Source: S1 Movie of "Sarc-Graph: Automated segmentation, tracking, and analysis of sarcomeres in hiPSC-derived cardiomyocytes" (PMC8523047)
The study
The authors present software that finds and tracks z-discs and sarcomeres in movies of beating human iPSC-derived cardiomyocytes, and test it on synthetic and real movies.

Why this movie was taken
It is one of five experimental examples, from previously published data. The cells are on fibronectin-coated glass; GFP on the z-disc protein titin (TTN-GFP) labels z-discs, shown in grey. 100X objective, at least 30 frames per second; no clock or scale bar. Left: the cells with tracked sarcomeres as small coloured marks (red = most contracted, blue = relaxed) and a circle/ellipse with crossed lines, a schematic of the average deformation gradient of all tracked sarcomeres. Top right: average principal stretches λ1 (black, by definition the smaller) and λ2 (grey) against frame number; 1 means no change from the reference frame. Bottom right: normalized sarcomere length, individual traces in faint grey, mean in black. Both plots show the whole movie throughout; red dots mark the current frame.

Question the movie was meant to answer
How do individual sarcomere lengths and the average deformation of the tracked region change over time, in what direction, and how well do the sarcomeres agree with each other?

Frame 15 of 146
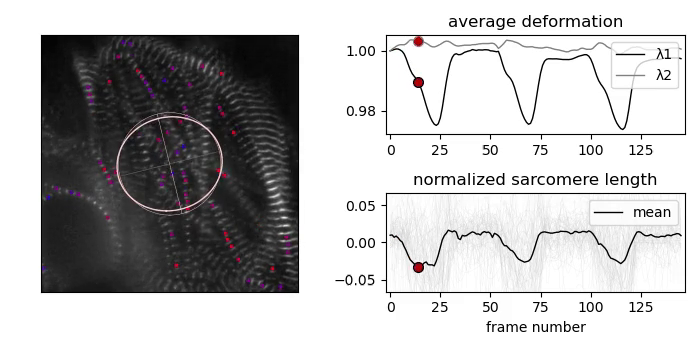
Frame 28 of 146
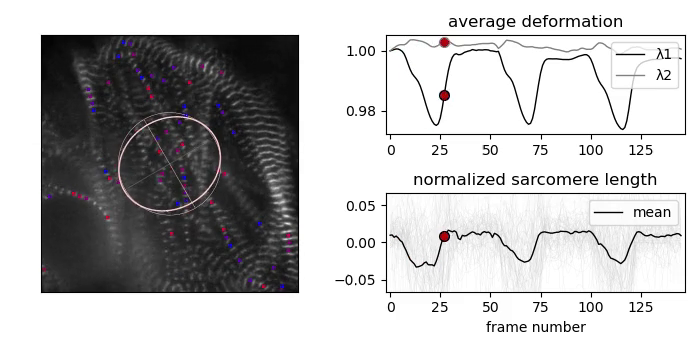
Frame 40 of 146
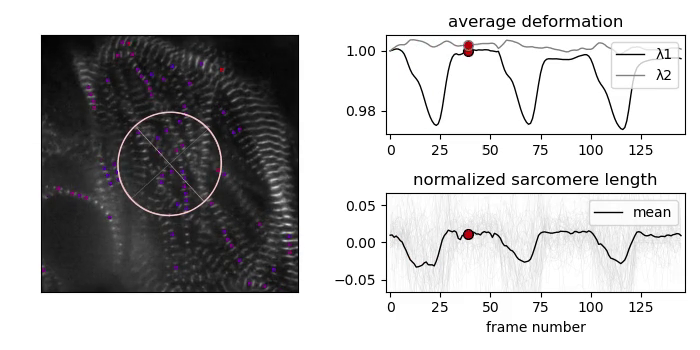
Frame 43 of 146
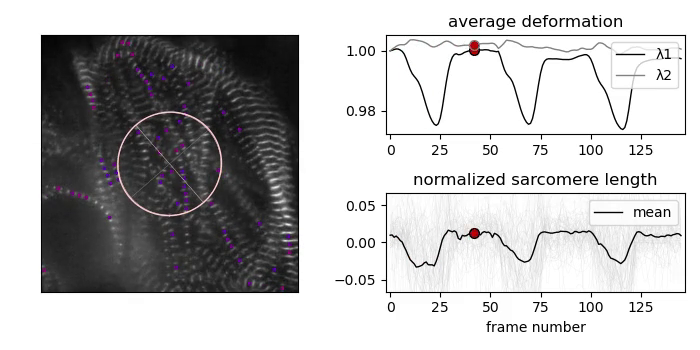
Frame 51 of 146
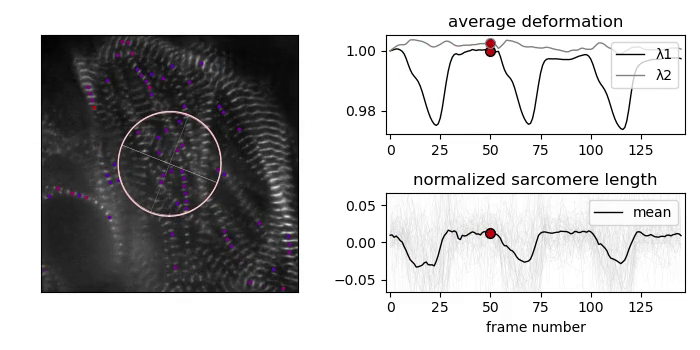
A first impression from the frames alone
The same staggered order of contraction recurs within one cell in all three beats. Seen: the central myofibril leads, the basal row follows in one or two frames, and the border row reaches half-contraction about six frames after the centre (at most 0.2 s) in every beat. The notes report a beat-to-beat rank correlation of 0.6-0.8. Established: an action potential normally crosses one cell in far less time than this, while calcium may reach the interior unevenly in immature cells lacking T-tubules. Inference: the order is a lasting property of the cell, set by local calcium delivery, myofibril strength or load. A work cited in the notes found largely random variation on soft gels, so near-fixed order on glass would be informative. Three beats is a small sample.

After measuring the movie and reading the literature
Heart-cell sarcomere rows shorten in repeatable order
In one movie of cultured human heart cells on glass, the row of contractile units at one cell border reached half of its shortening about five to six frames after the central row in 3 of 3 beats; the cause was not tested.

No test of cause was possible: there is no calcium, force or membrane signal, and the soft-gel movie had too few tracks. What follows is timing.

In sample E1, the border row reaches half-contraction 6.4, 5.2 and 6.0 frames after the central row, in 3 of 3 beats. Marker spacing and motion of the grey image give the same order. Central before basal is less secure: row averages differ by 1.2-1.7 frames, but single-sarcomere feet coincide. Patch decorrelation gave the opposite border-basal order; it responds to translation as well as length, so I set it aside, but it is a disagreement.

Across 52 usable sarcomeres, beat-to-beat rank correlation is 0.56-0.65, above shuffled labels (0.55 against 0.15), and 0.88 across 14 hand-picked chains. Single sarcomeres still vary as much between beats as from one another, so the order is partly fixed. Three of 4 other movies also keep an order, E5 weakly; the fourth was not testable. The border lateness itself is seen only in E1.

The border row is not merely slower: its first movement is late too. Lower upper-left sarcomeres are later still. The lag is about 0.2 s at 30 fps, which clip length and the unpaced beat rate favour, or 0.13 s if E1 and E2 were paced at 1 Hz.

A lasting local property is supported; which one is not. Mechanical differences on glass are my best guess, at 45%. Gel work finds heterogeneity increasingly static with stiffness, and adult-cell work finds similar calcium in shortening and stretched sarcomeres. Against it, 29 late sarcomeres are not pre-stretched in a fixed window, amplitude hardly predicts onset, and E2 on glass is less static. Calcium spread stays open: a source model explains about a fifth of the beat-averaged variance, and residual order remains. The border row may also belong to a neighbouring cell.

The source paper says E1 is not in perfect sync and plots overlaid traces and falling correlation with distance, but I found no onset order in what I read. The nearest opened paper, PMC13574337, already separates static from stochastic heterogeneity and predicts a fixed part on stiff surfaces. What remains new is a small example: row onset order in one field over three beats.

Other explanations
(a) Uneven calcium delivery or slow intracellular spread, about 25%. For: the border foot itself is 2.9-4.6 frames late; a spreading source fits the beat average better than chance (R2 0.22, permuted 95th percentile 0.16). Against: single-beat R2 is 0.24 / 0.10 / 0.15; order remains after removing the trend (0.51-0.63); centre before edge opposes simple surface-first delivery (inference). No calcium channel: untested.
(b) Border row or arc belongs to, or is driven by, a neighbouring cell, about 15%. No membrane marker: untested. It would not explain late sarcomeres inside the main cell (upper-left chain), but it would remove 'within one cell' for the border row.
(c) Tracking, smoothing, out-of-plane motion or compression artefact, about 5%. Against: marker spacing and grey-image flow agree with colour. For: markers share one tracker, flow is noisy, and patch decorrelation gave the reverse order.
(d) Several causes together, or none of these, about 10%.

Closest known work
PMC13574337 (nearest; opened in passages): hiPSC-CM sarcomeres compared across beats by serial and mutual correlation; heterogeneity mostly stochastic at 5-9 kPa, increasingly static on stiffer gels. Same: persistent individual behaviour. Left as new: onset order between rows in one E1 field on glass, 3 beats; a fixed component there is expected, so the first reader's contrast is weaker than stated.
PMC13307558 (opened): adult cardiomyocytes, shortening and stretched sarcomeres with similar local calcium; not onset order.
PMC6485312 (opened in passages): source of E1/E2, immature nonlinear sarcomeres; no row order in passages read.
PMC10355805 (tried, not in open collection): known only through PMC13307558.

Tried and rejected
General pre-stretch of late sarcomeres: rho 0.50 in a check was biased by longer windows; about zero with fixed windows. Planar wave: R2 0.14 / 0.06 / 0.10. Early starters overextending at beat end: rho -0.13, p 0.37. Amplitude as cause: rho -0.27, p 0.05. Patch decorrelation: reverse order, not used for length timing. Soft-gel control E3: too few tracks.

